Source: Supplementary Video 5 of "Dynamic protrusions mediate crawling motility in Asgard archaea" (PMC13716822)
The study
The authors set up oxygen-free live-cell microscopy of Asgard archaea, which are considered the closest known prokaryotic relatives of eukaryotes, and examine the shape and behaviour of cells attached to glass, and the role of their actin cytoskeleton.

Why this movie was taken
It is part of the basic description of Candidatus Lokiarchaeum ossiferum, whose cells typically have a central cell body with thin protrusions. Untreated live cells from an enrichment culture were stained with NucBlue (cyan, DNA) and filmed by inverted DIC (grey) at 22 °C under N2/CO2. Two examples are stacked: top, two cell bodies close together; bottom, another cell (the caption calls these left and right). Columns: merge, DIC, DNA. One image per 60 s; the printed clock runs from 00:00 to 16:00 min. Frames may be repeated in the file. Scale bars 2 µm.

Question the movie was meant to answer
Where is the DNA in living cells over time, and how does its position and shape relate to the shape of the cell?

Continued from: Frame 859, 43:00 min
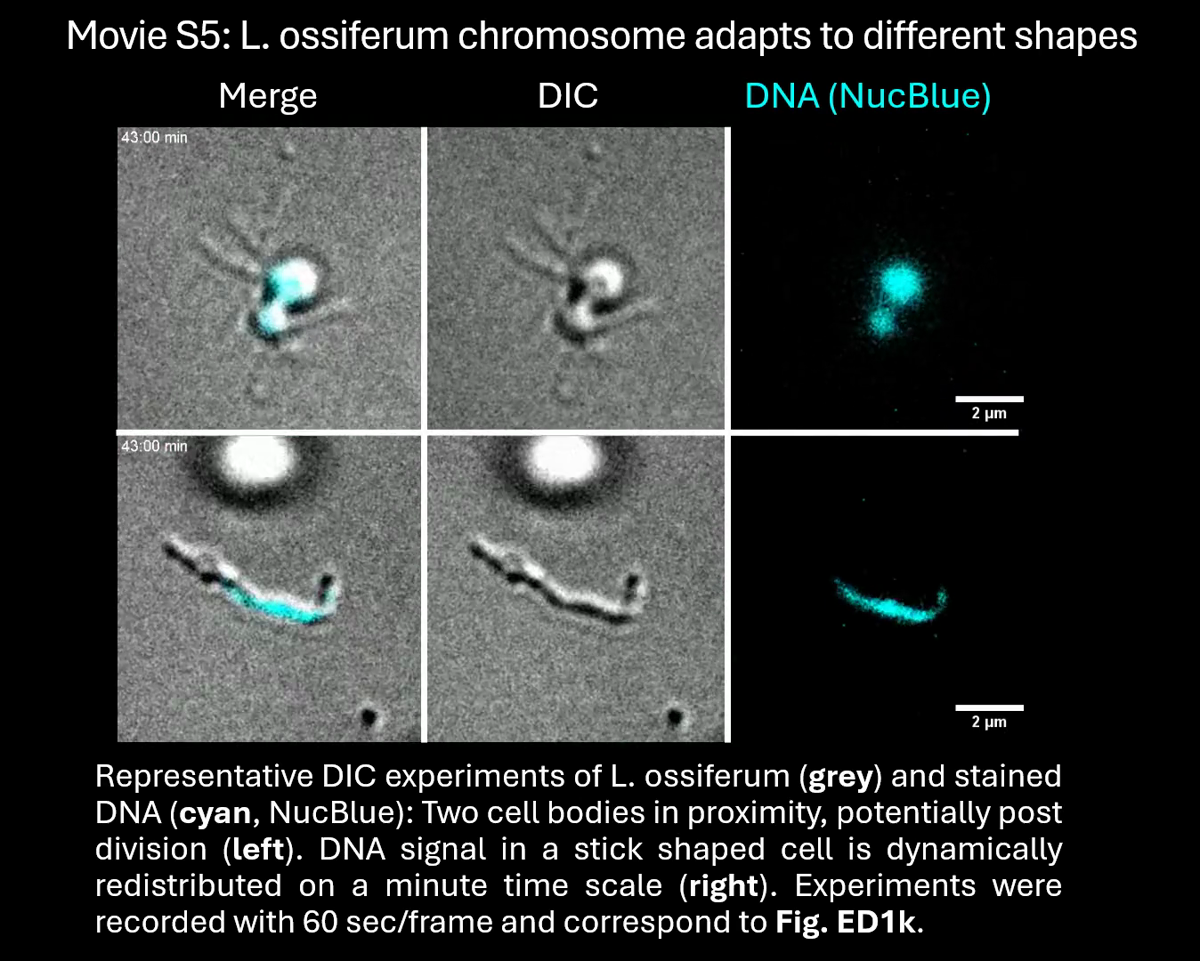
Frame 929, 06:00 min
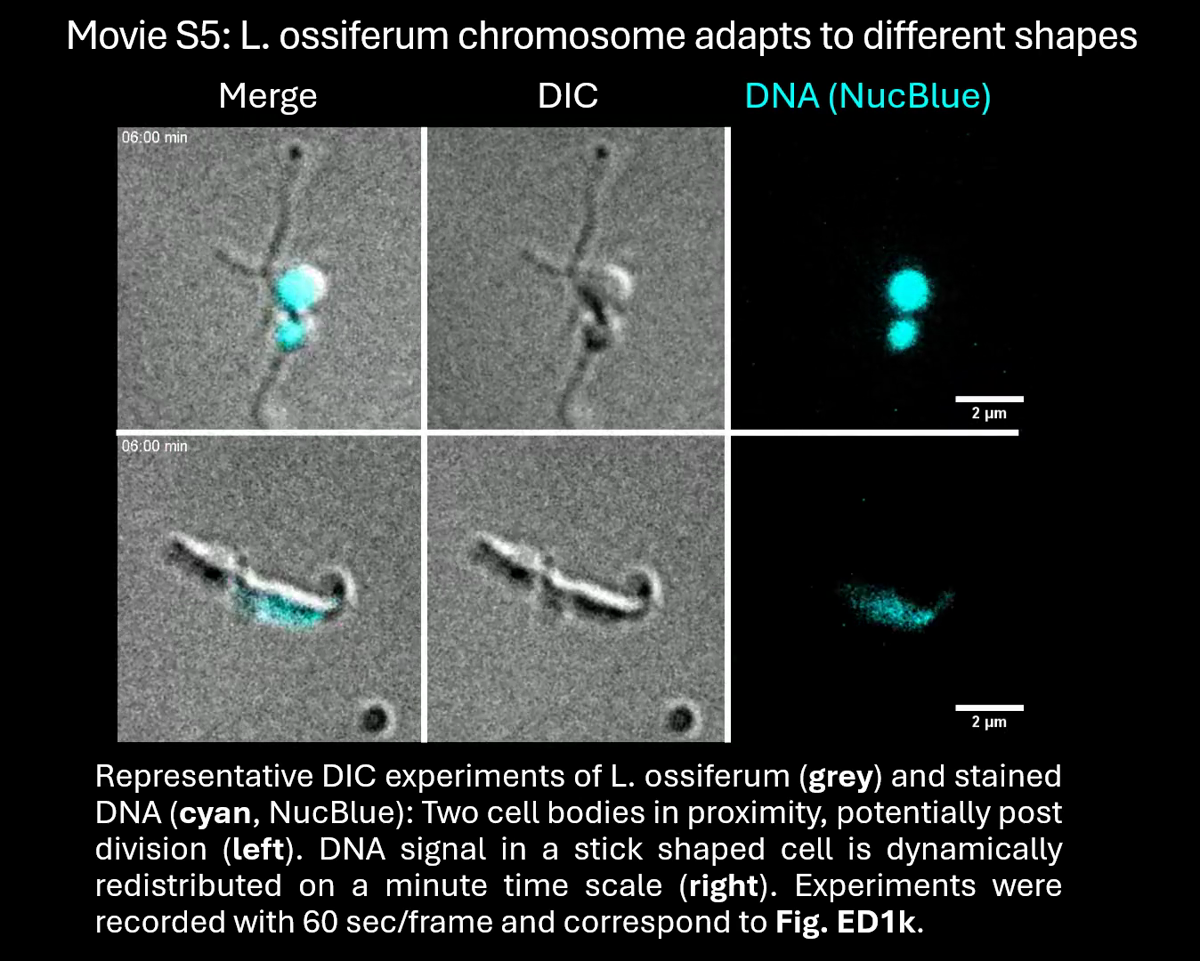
The stick-shaped cell stays in place for 23 minutes, and its chromosome keeps running from the junction into the hook. At 58 min a side projection reappears at the junction and the DNA's near end curves toward its base. By 02 min the projection has subsided and the curve is shallower, so a local cell deformation probably bends the chromosome without drawing it into the DNA-free arm. At 06 min the DNA looks broad and hazy, but the cell's edges are also thicker and the paired DNA masses are at their sharpest, so a focus shift is likelier than decondensation.

The paired bodies turn about 40–45° together by 48 min, swing back by 59 min and end halfway between, supporting attachment. Their DNA blurs at 54–58 min, then resolves at 06 min into compact masses about 1.2 and 0.85 µm wide, 1.3 µm apart. These widths match the first frame, about five hours earlier by the clock, so their form is stable. Protrusions lengthen and rearrange; the larger body's grow past 4 µm, and at 06 min the smaller body bears a long one, newly extended or moved into focus. All remain without detectable DNA.

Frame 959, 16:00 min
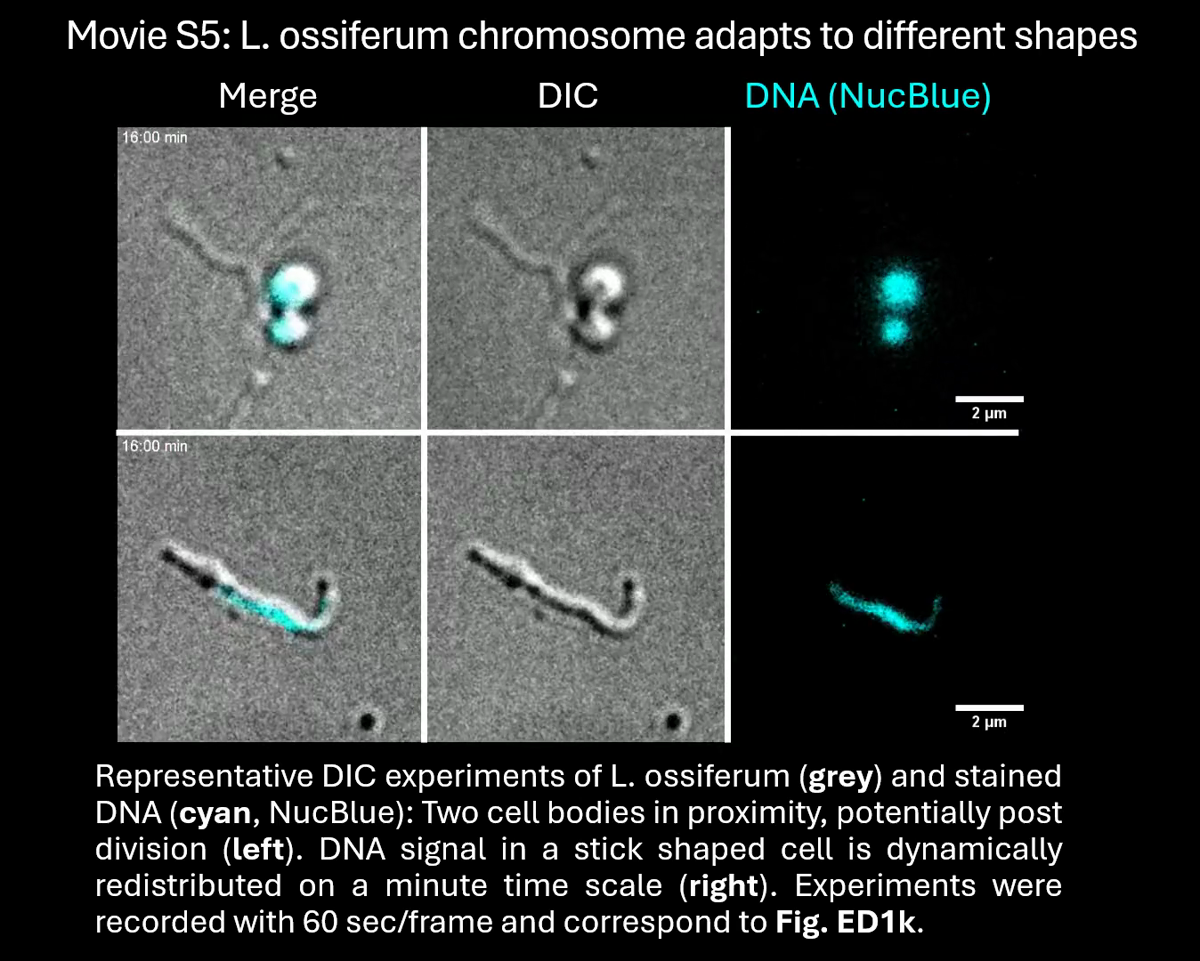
The stick-shaped cell keeps its chromosome spread from the junction into the hook as this recording ends, about 5 h 16 min by the clock. The haze at 06 min is gone by 07 and a similar one at 14 min clears by 15; both times the paired DNA masses are at their sharpest, confirming a focus shift. The hook opens and closes slightly and the DNA follows it over roughly 3.5–4 µm, dimming in the hook at 09 min and returning. By 16 min the junction outline is almost smooth, yet the DNA still stops about 2 µm from the tip of the DNA-free arm, again suggesting an internal block or anchor.

One protrusion beside the larger paired body lengthens unevenly from about 1.5 to 3 µm, with setbacks at 09 and 12 min, while its neighbour shortens from nearly 4 to about 2 µm. The opposite trends suggest real growth and retraction, perhaps actin-driven, but the setbacks leave room for movement through focus. The smaller body's protrusions fan, fork and fade. Neither body's DNA changes: the masses remain round and 1.3 µm apart.

Overall, the chromosome follows the compartment holding it, round in bodies and elongated in the stick, but does not enter every protrusion. Confinement fits best; active forces remain untested here.

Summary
The chromosome of *Lokiarchaeum ossiferum* behaves like a soft polymer that follows the part of the cell holding it, with no nuclear envelope known to protect its form. The clock wraps each hour, so times here are hours:minutes, counting five wraps.

In the stick-shaped cell, which lacks a round body, DNA changed from a wedge (0:00) to a pronged triangle (by 0:10), a thin Y (about 0:30) and a rod (0:39). The cell repeatedly sprouted slender, DNA-free arms. At 1:06, 1:25, 2:25 and 3:16 DNA spread into a new arm only minutes after it appeared; the arm that formed at the junction at 1:54 never took up detectable DNA. DNA became a 1.6 µm plump spindle while that arm grew past 5 µm (3:00), then drew out within a minute of its shortening (3:04). From about 3:24 its path stayed near 3.5 µm while the cell was displaced (4:28), swung back (4:32) and hooked.

The paired bodies rocked and turned together while their thin protrusions turned over within minutes, yet each kept one round DNA mass.

Confinement, with the cell probably remodelled by actin, fits best. Neither actin nor force was visible here.

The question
The movie answers the descriptive question clearly for these two examples, but answers the cause only partly. DNA is round inside round bodies (top, 0:00 and 5:16) and elongated inside the stick, where it bends, branches, stretches and shortens within minutes (bottom, 0:00, 1:41, 2:54, 3:00, 5:16). The match is selective: thin protrusions and the stick's opposite arm show no detectable DNA, even when long (3:00). Arm length does not set DNA length strictly (1:34 against 1:38). Several hazy frames are shared focus shifts, since the stick blurs exactly when the pair is sharpest (3:08, 3:45, 5:06, 5:14). With two examples, no actin label and no perturbation, passive confinement cannot be separated from active pulling or anchoring.

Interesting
From about 3:11 to the end the near end of the stick's DNA usually stays about 0.6 µm from the junction, even when the junction itself moves, and the arm beyond stays DNA-free although it looks about as thick as DNA-filled parts. Faint DNA had reached the junction earlier (1:21, 2:52), so the limit is not absolute. This suggests a block or anchor carried with the cell, or dense cytoplasm. In fixed cells ribosomes fill bodies and protrusions alike (PMC9834061), while some uncultured Lokiarchaeota keep DNA apart from ribosomes (PMC8776820). I am moderately sure of the exclusion, less of its cause; weakly stained DNA could escape detection. Actin and membrane labels, cryo-tomography of the junction and actin inhibitors would test it.

One tip of the stick stayed in place as a small knob for about two hours (1:00 to 3:17) while arms grew and vanished beside it, and was gone once a new arm had formed (3:18). I am fairly sure this was an attachment to the glass. Interference reflection imaging would test it.

The paired bodies move together for over five hours with their DNA centres 1.15–1.35 µm apart. I am fairly sure they are attached, but cannot tell incomplete division from adhesion or from two bodies of one cell; another movie of this study shows body-like structures merging. Membrane labels, photobleaching of a cytoplasmic dye and longer filming would help.

The pair's DNA masses keep unequal widths, about 1.2 and 0.85 µm across their outlines. DNA content may differ, or compaction may scale with body size. The difference is clear, its meaning uncertain; integrated 3D DNA intensity and labelled origins across many cells would distinguish these.

